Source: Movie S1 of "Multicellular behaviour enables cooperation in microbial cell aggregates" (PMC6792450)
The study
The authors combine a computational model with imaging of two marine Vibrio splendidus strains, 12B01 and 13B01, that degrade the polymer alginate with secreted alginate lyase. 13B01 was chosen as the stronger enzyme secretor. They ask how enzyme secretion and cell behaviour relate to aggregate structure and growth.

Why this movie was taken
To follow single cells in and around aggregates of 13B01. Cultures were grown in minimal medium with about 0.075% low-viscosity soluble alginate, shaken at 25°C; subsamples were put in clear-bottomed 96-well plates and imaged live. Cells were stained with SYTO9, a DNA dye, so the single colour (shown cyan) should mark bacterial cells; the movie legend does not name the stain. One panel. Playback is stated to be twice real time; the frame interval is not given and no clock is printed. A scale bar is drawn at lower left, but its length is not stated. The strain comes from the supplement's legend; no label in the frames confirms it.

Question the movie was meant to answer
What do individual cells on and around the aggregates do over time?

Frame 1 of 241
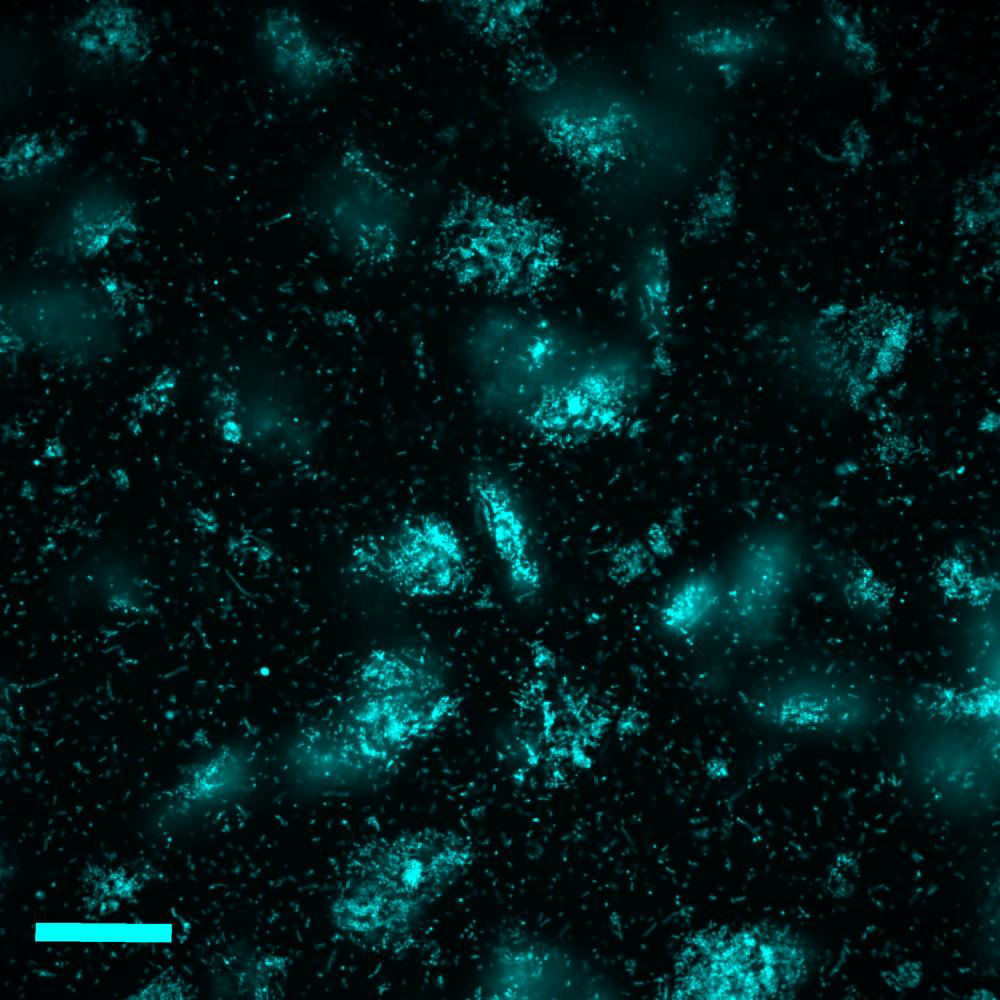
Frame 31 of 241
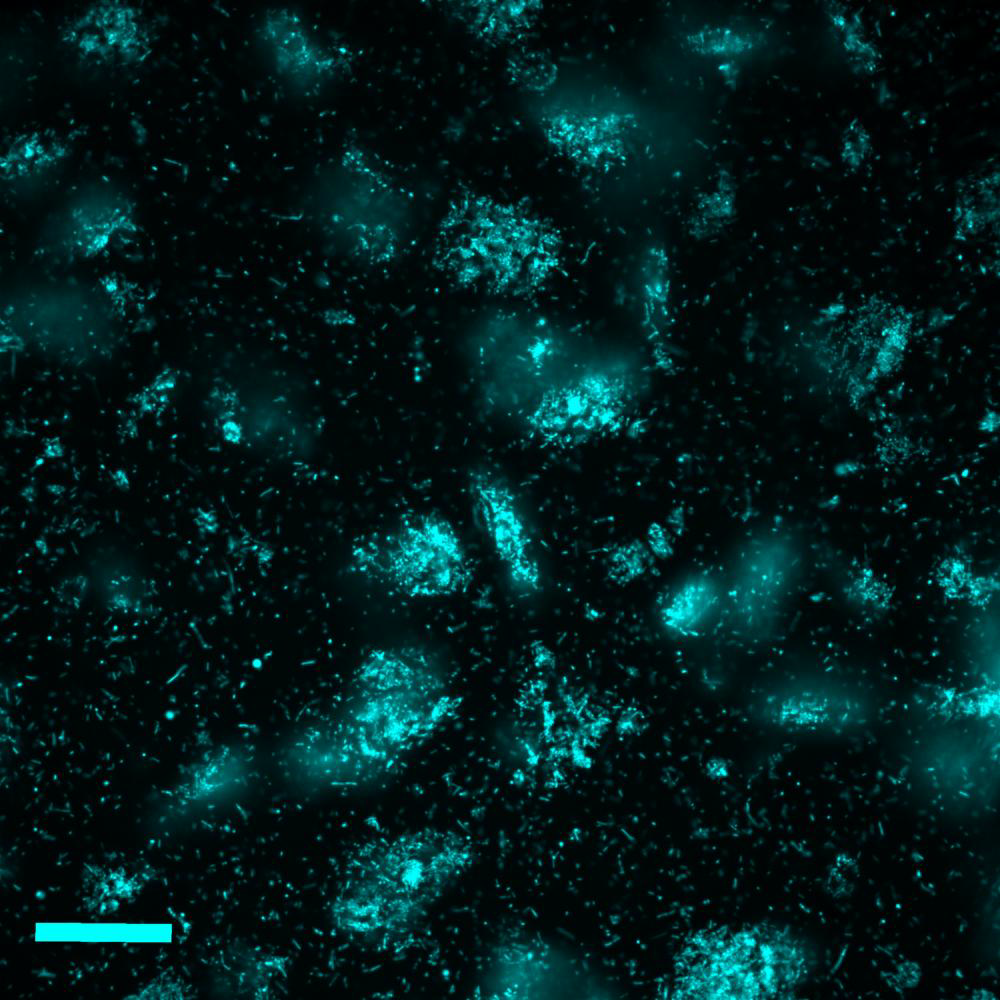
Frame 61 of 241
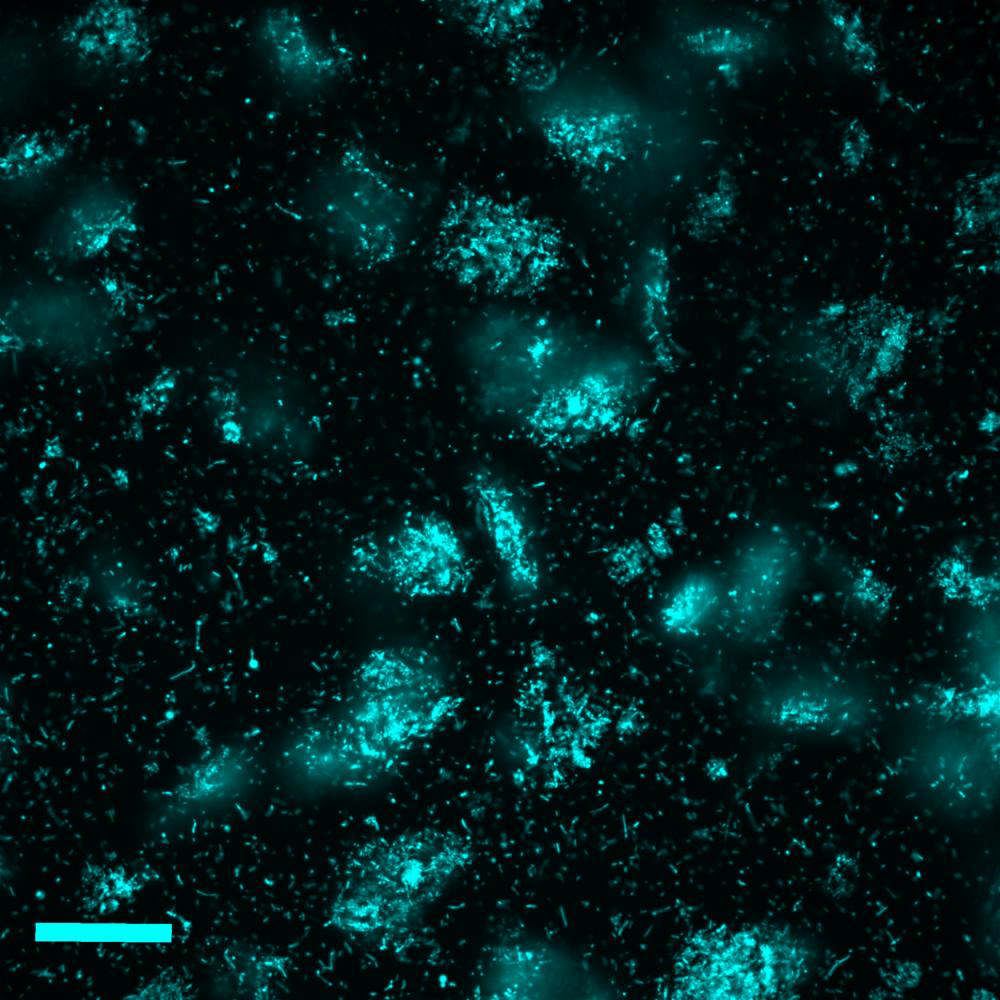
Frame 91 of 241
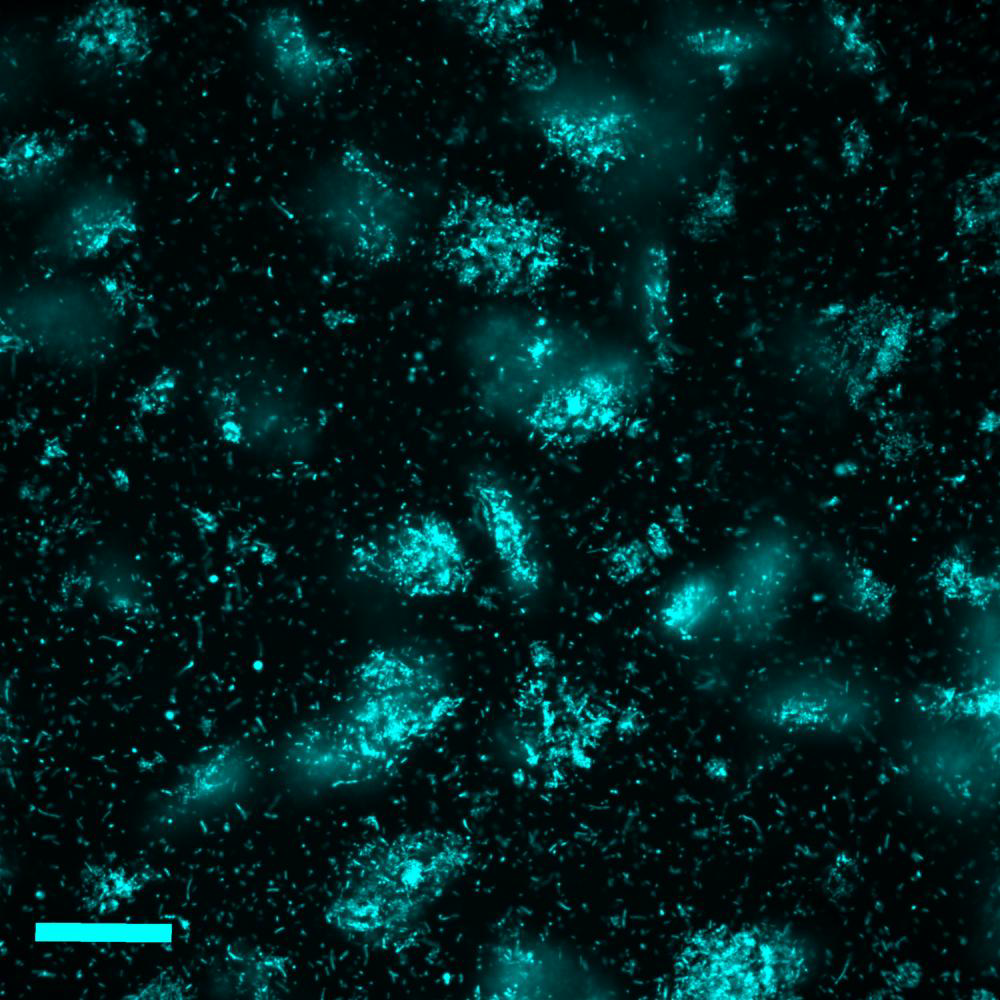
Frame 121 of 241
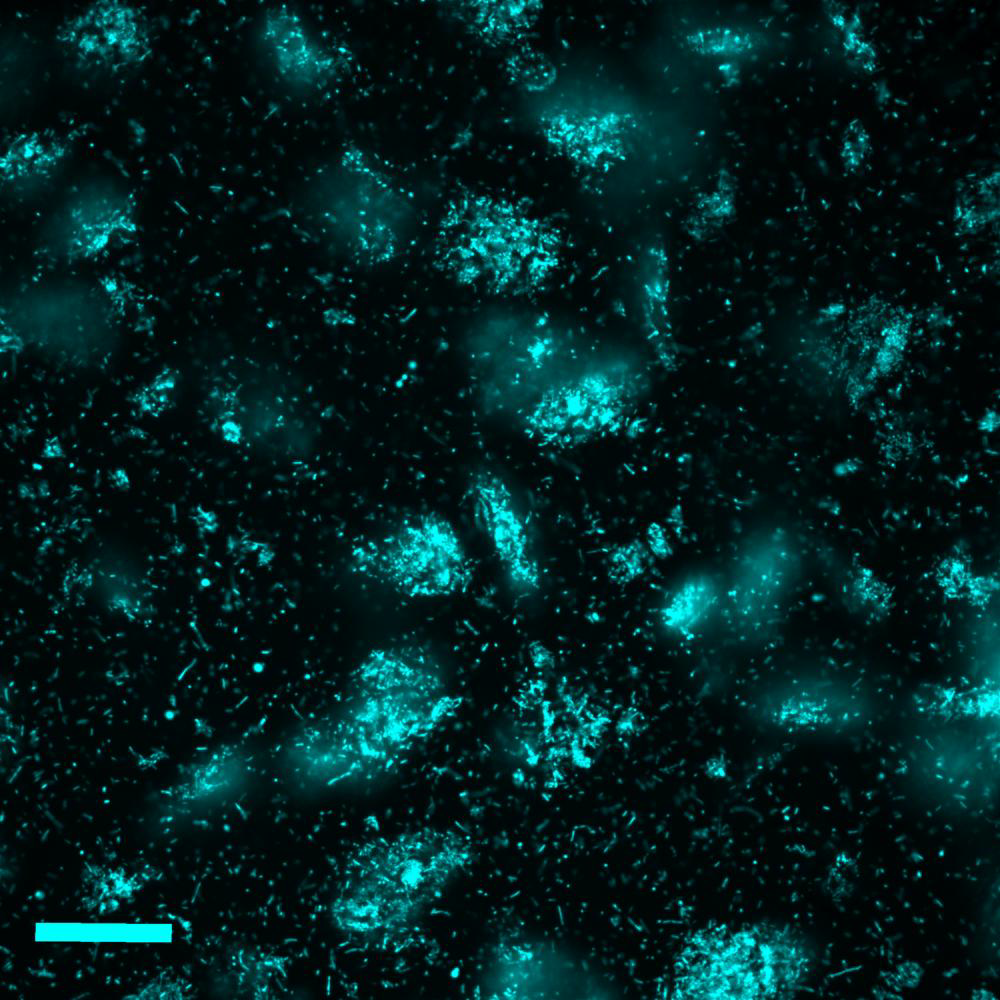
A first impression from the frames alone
Long, flexible bodies pivot and bend in place among much shorter rods. Seen: the lower body is tilted, bent, foreshortened, straight, hooked and bowed at different times but hardly travels; the upper one pivots and ends nearly level. Established: rod walls are stiff, so bending on this scale fits a chain with flexible junctions or a very long thin filament. Inference: unseparated daughters on a loose tether could seed clonal clusters, so groups could start by failed separation as well as by collision. Stress or dye-induced filamentation is an alternative.

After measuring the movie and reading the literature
Rare long bacteria change shape; bending is unproven
A few long bodies, several times the usual cell length, lie around the alginate-grown clusters and appear to bend in place, and one in a sharper movie is pinched like two unseparated cells, but a stiff curved body turning in depth could look much the same.

The tests that would settle this finding cannot be run here: there is no membrane stain, no unstained or alginate-free culture, and no recording through divisions. The rigid-versus-flexible test could be run and came out undecided.

Seen: most objects around the 13B01 aggregates are short rods, but 5-22 of 604-957 objects per frame are thin and several times longer, with a few clumps in that count. The named pair is present throughout, with negligible drift. The upper body pivots from steep to nearly level. The lower one tilts, kinks, hooks and bows while its midpoint stays within a box smaller than its length.

Not shown: that either wall bends. The upper body's end distance does not shrink as it looks more bowed (23.2 to 24.0 px), as for a stiff curved rod rolling. For the lower body, 61 of 115 clean frames lie near the straight state, more than a rigid helix gives at 0.2-0.6 px tracing noise, but 1 px noise brings a rigid rod to 47-55% at its upper limit. Its contour also grows with bow while its chord barely shortens, which leans to rigid. So one of four S1 bodies examined leans towards flexible and none is proven.

The best hint of a chain is one body in Movie S2, same strain and sharper. A pinch recurs in 18 of 31 sampled frames, and the largest bend lies within 3 px of it in 14 of those 18, in both directions (by eye). Against it, 13 frames show no pinch at that place, including the frame with the largest bend, and its length is unrelated to its angle in 19 clean frames, so a rigid bent body turning is not excluded. The 12B01 movies have too little open fluid to serve as controls.

Cause and consequence are untested. Failed separation, starvation and dye stress all remain; long bodies are present at frame 1. No cluster founding was scored. Whether 'hardly travels' means tethering depends on the frame interval, given as 2 s in the supplement and 0.1 s by the Figure 3 legend.

The source paper does not report chains in the text or figures examined. The nearest opened paper, PMC10119383, already shows founder lineages staying together in this strain, and Vibrio filaments are known. What is left is a modest sighting of rare long bodies, one pinched. Its likely value is as a reason to repeat the culture with a membrane stain.

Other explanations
1. Stiff curved or helical single filament turning in depth. FOR: upper-body end distance does not shrink; L and arc bodies fit; lower body can be matched once 1 px noise is allowed; filamentous V. cholerae are about 10 um and described as helical. AGAINST: lower body exceeds rigid predictions at 0.2-0.6 px noise; rigidity does not explain the S2 pinch. About 45% for the lower body, 60% for the upper.
2. Separate cells stuck end to end by matrix. FOR: upper body has bright ends with small cells attached. AGAINST: smooth, even width of the lower body. 15%.
3. Filamentation from starvation, age or dye stress. This is a cause, compatible with 1. Long bodies are present at frame 1, so they did not grow during recording; earlier stain exposure and starvation are untested.
4. Focus, overlap or tracing artefact. Explains f86-101 and some contour jumps; not the in-focus kinks. 5%.
5. Tethered or just slow: the supplement gives 2 s per frame but the Figure 3 legend implies 0.1 s. Lower-body MSD is 130 px2 at lag 100 and 30 px2 at lag 200. By my estimate a free 10 um rod would move much more at 2 s, but not at 0.1 s. Undecided.

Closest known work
Nearest opened: PMC10119383 (passages): 13B01 and 12B01 on alginate; cells from one founder stay close, and it states that aggregates can form if cells do not disperse after division. Same strain and clonal idea; it gives no chains or long bodies in the passages returned. Left as new: only the sighting of rare long bodies, one pinched, in 13B01 cultures.
PMC11708025 (passages): V. cholerae filaments about 10 um, often from unsuccessful fission, induced by stress; helical swimmers rather than stationary jointed bodies. 
PMC13367819 (passages): 12B01 groups; no chains in the passages. 
PMC11493405 (passages): alginate dispersal; no filament or chain morphology found. 
PMC5607218 (opening in search only, not opened): Caulobacter division mutant with chained cells and skinny connections.

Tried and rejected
First tracing of the upper body included attached cells; replaced by end tracking. Lower-body chord versus bow: contaminated by neighbours and selected by length, and what it shows leans to rigid. Mode-plane test: clear with one noise setting, weak once noise and incomplete tracing were varied. S2 length-versus-angle test: no relation in 19 clean frames, not decisive. Two-segment fits of the L-shaped body: disturbed by passing cells. Septa in the lower body: dip too weak. Literature searches for Vibrio chaining on alginate found no direct report; open titles and abstracts only.

